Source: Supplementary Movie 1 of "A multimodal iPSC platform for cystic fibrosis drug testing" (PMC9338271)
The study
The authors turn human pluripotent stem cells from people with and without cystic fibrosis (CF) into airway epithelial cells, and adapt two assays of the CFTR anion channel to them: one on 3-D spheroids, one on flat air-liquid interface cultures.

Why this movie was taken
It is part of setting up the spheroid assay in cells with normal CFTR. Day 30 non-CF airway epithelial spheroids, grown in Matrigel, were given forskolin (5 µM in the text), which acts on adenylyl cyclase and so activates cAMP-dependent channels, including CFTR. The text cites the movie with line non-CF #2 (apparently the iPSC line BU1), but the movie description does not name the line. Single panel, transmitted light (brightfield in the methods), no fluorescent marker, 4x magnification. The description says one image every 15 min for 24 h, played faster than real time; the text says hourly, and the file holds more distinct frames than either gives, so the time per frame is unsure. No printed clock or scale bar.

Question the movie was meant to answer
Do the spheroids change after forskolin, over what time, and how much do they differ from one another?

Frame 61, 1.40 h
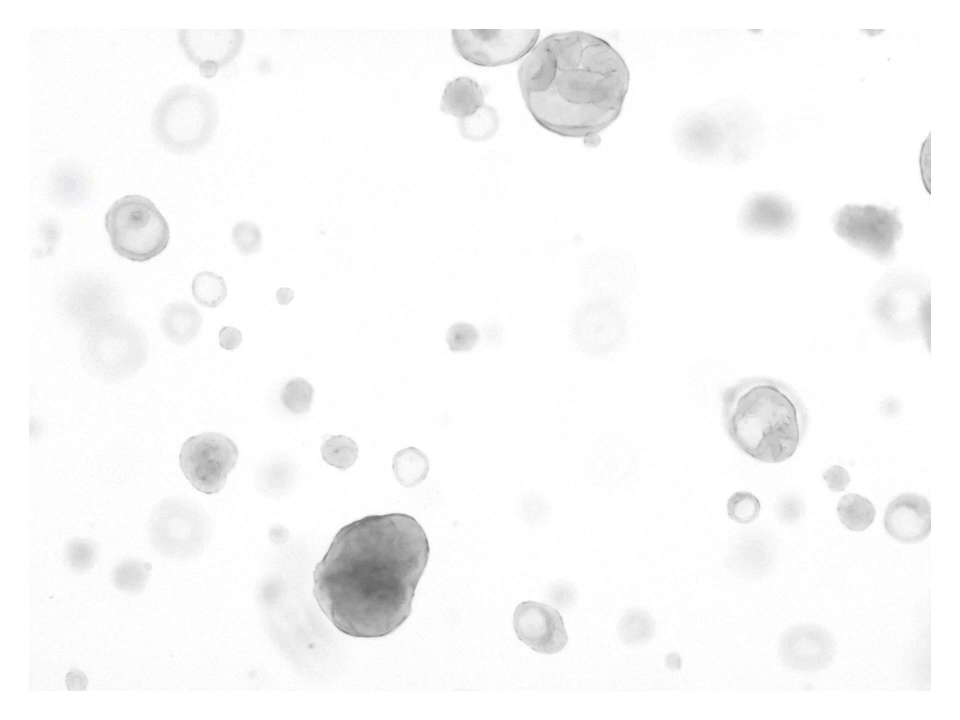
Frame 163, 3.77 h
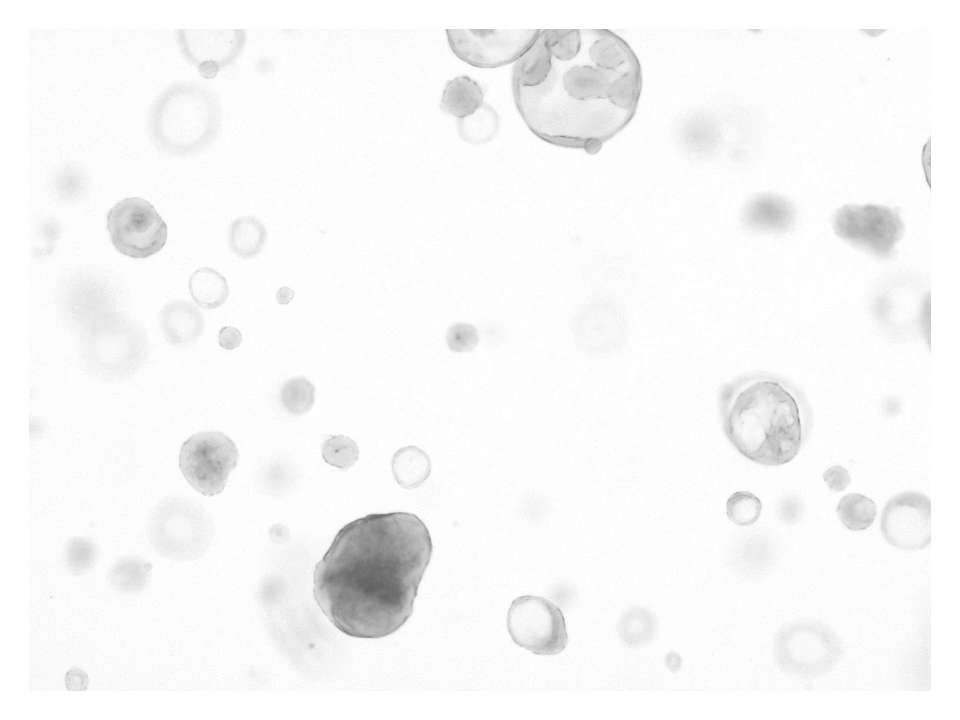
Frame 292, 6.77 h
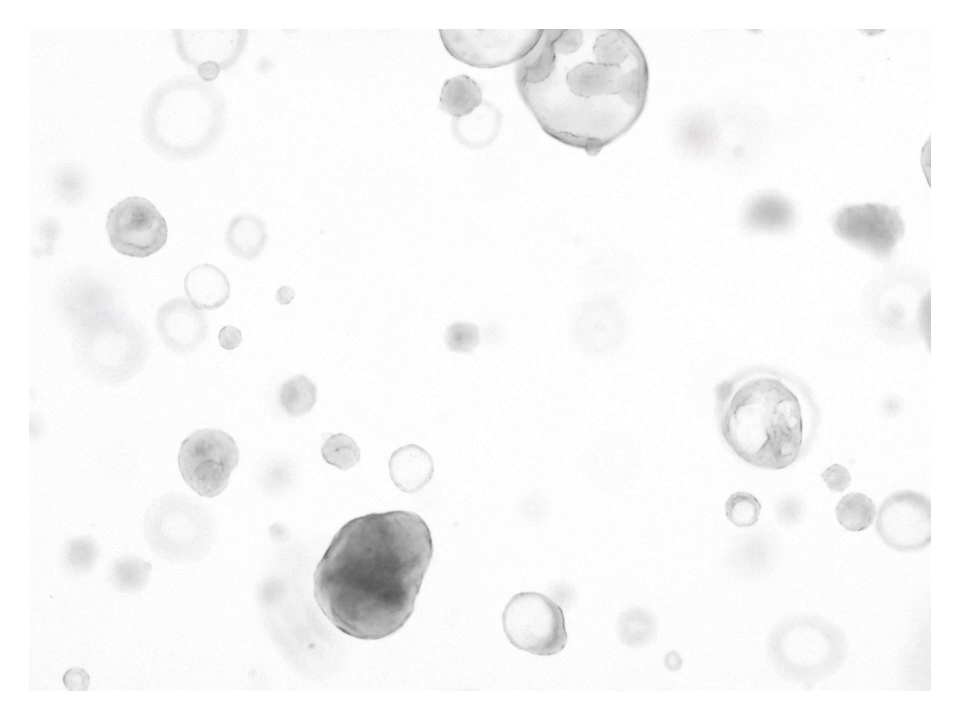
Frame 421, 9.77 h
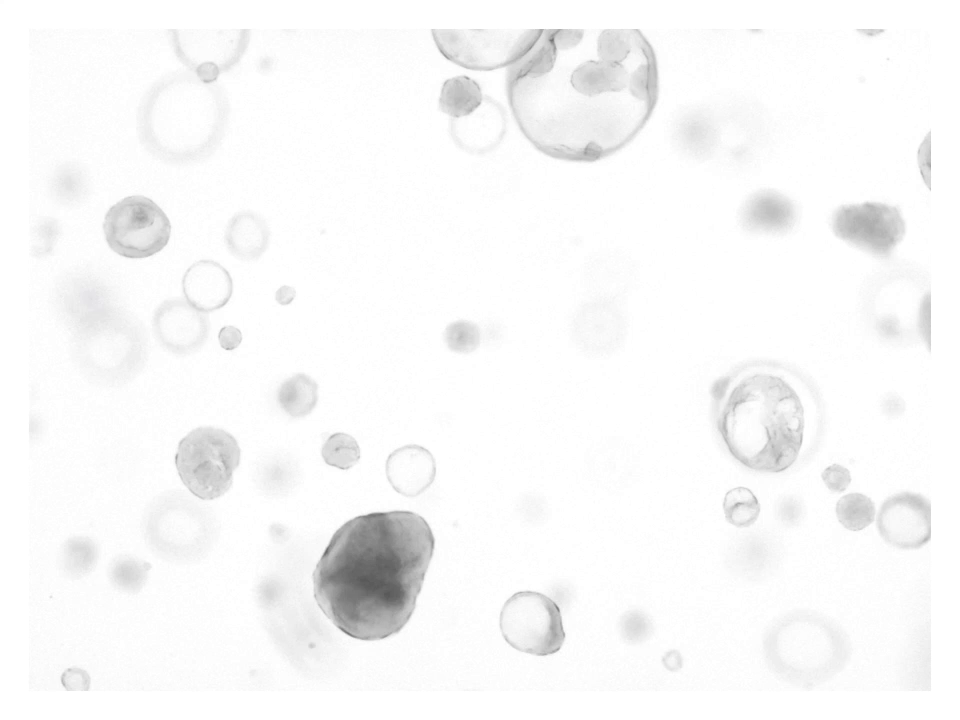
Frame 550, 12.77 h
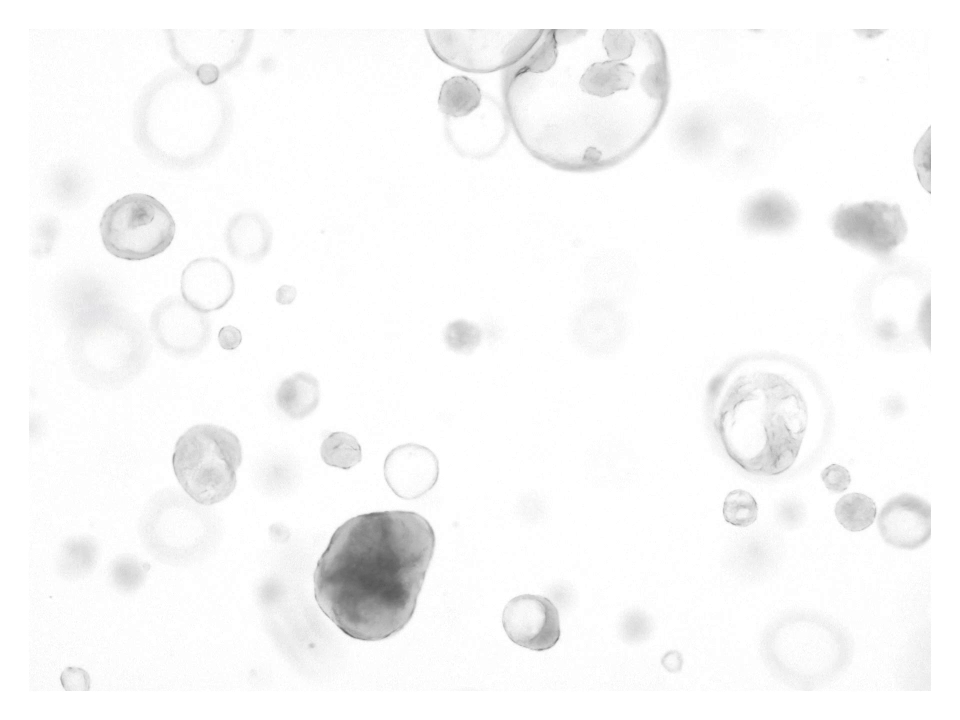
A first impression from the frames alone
Partial fluid loss followed by immediate refilling past the earlier maximum. Seen: the spheroid widens until about 5.8 h, narrows over about an hour with a flattened flank and lower wall, then widens again at a rate broadly comparable with before and passes its previous size. Later growth slows but no second loss is visible. Inference: the wall lost fluid and then resealed or relaxed while secretion stayed intact, like a relief valve that opened once. Cycles of filling and release are known in other lumen-bearing systems, but a single slow, partial, self-correcting loss under forskolin would directly distort a size-based CFTR assay. A loss spread over an hour fits junctional leak, transient absorption or wall contraction better than a burst.

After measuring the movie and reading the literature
A swelling spheroid shrinks once, then refills
About 5.7 hours into forskolin treatment one large airway spheroid (1 of 13 followed) began to shrink on one flank, lost about a fifth of its visible area in roughly an hour, then abruptly stopped shrinking and refilled past its old size, which fits, but does not prove, a local leak of its wall that closed again.

The tests that would settle the cause, a dye in lumen or gel, a junction marker, a z-stack and a vehicle movie, do not exist here. What follows is one event in 1 of 13 spheroids followed.

Forskolin makes these airway spheroids pump fluid into their lumens, so size is read as CFTR activity. One large folded spheroid at the top edge breaks its growth once. Visible area peaks at frame 249 (nominally 5.8 h), falls 19% by frame 297 (6.9 h), passes the old peak at frame 369 and never reverses again. Distant objects shift less than a pixel while the flank retreats 15-20, and none of twelve other spheroids shows the same V. The first reader's observation stands.

The loss does not begin everywhere at once. The lower-left flank turns inward at frames 245-247, the bottom at 251-257, the right side at 257-261. The lumen darkens and clears again with size, as a wall thickening on deflation would. The small solid spheroid beside that flank moves away by 1.6 pixels, more than in any of 72 windows outside the event (maximum 0.87), and partly relaxes when refilling starts. A contracting wall should drag gel inward; fluid escaping between wall and gel would push it out.

That sign rests on one clean neighbour. The ring beside it is confounded by growth, the upper-left spheroid gives no support, one distant blurred object drifts by 0.6 pixel, and displacement shows no clean decay with distance. No plume is seen.

I infer, at about 70%, a local leak that opened, discharged for about an hour and closed while secretion continued. Refill was at first somewhat faster than earlier growth (23 against 17.5 px2 per frame), then similar; swelling was delayed about 2.7 h. Wall contraction and out-of-plane movement remain possible because the top is outside the frame and depth is missing.

The paper does not describe this. It excludes edge and 'burst or flattened' spheroids from its whole-well assay and sampled time-lapses hourly; its individual traces contain unexplained dips. The phenomenon is known: pancreas and bile-duct tumour organoids shrink for 30 min to 2 h and re-expand, modelled as rupture, and the zebrafish endolymphatic sac relieves pressure through barrier breaks. What is left is a new setting with a measured place and direction of onset. In an hourly trace this spheroid would drop by about 21-39 points of its initial area, depending on sampling phase.

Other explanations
1. Local wall contraction: about 12%. For: flank-first flattening. Against: at constant volume other parts should bulge, but after about 15 frames all visible sides retreat and the clean neighbour moves out, not in. Bulging out of plane or above the frame edge is not excluded.

2. Tilt, roll or movement out of plane or beyond the edge: about 10%. For: the top is cropped and there is no z. Against: both flanks and the bottom close in, internal lobes keep their arrangement, lumen darkness reverses and recovers.

3. Reversal of transport (temporary absorption): about 4%. Against: flank-first onset and sharp kinks under constant forskolin.

4. Drainage into the touching upper-left spheroid: about 3%. Its edge growth slows rather than accelerates in the window (1.60 to 1.11 px), and deformation begins on the free flank.

5. Culture disturbance, drift or splice: about 1%.

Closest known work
Nearest, PMC7903752 (opened): mouse pancreas and human cholangiocarcinoma organoids inflate, shrink and expand again; 'size oscillations' last 30 min to 2 h, are counted from 5% volume loss, are not synchronised, and are modelled as rupture and leakage. Same: duration, partial losses, asynchrony, re-expansion. Left as new: the setting (forskolin-stimulated iPSC airway spheroid in a CFTR assay), the measured flank-to-flank delay, and the outward shift of one neighbour; the passages I read had neither of the last two.

PMC6008045 (opened): zebrafish endolymphatic sac, slow inflation and rapid deflation, dye showing barrier breaks at deflation. Same idea of relief and reclosure; differs as a specialised in vivo valve that cycles.

PMC8664257 (abstract only): inflation-deflation cycles in Hydra spheroids. PMC10997591 and PMC12807866 (abstracts only): ion-driven inflation; permeability controlling lumen pressure.

Searches on forskolin-swelling assays with bursting or shrinking showed no described transient loss and refill in titles and openings.

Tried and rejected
Drift or stage jump: under 1 px for distant objects. Frame interpolation stretching a burst over one hourly interval: suspected because 48 frames is close to an hour, but sampled frames are distinct, no key-frame rhythm was found, and rim motion is staggered by angle. Culture-wide event: not seen in 12 other kymographs. First rim tracker failed at 70-80 deg and was replaced. Ring neighbour by translation tracking: confounded by its growth, refitted, still not decisive. Upper-left spheroid edge as a second witness of outward push: rejected, it moved more before the event. Push by the ring growing against the solid neighbour: unlikely, since the ring grows steadily before, during and after while the shift is confined to the event. Plume in the gel: not found. A distance-decay map of gel displacement gave no clean decay.

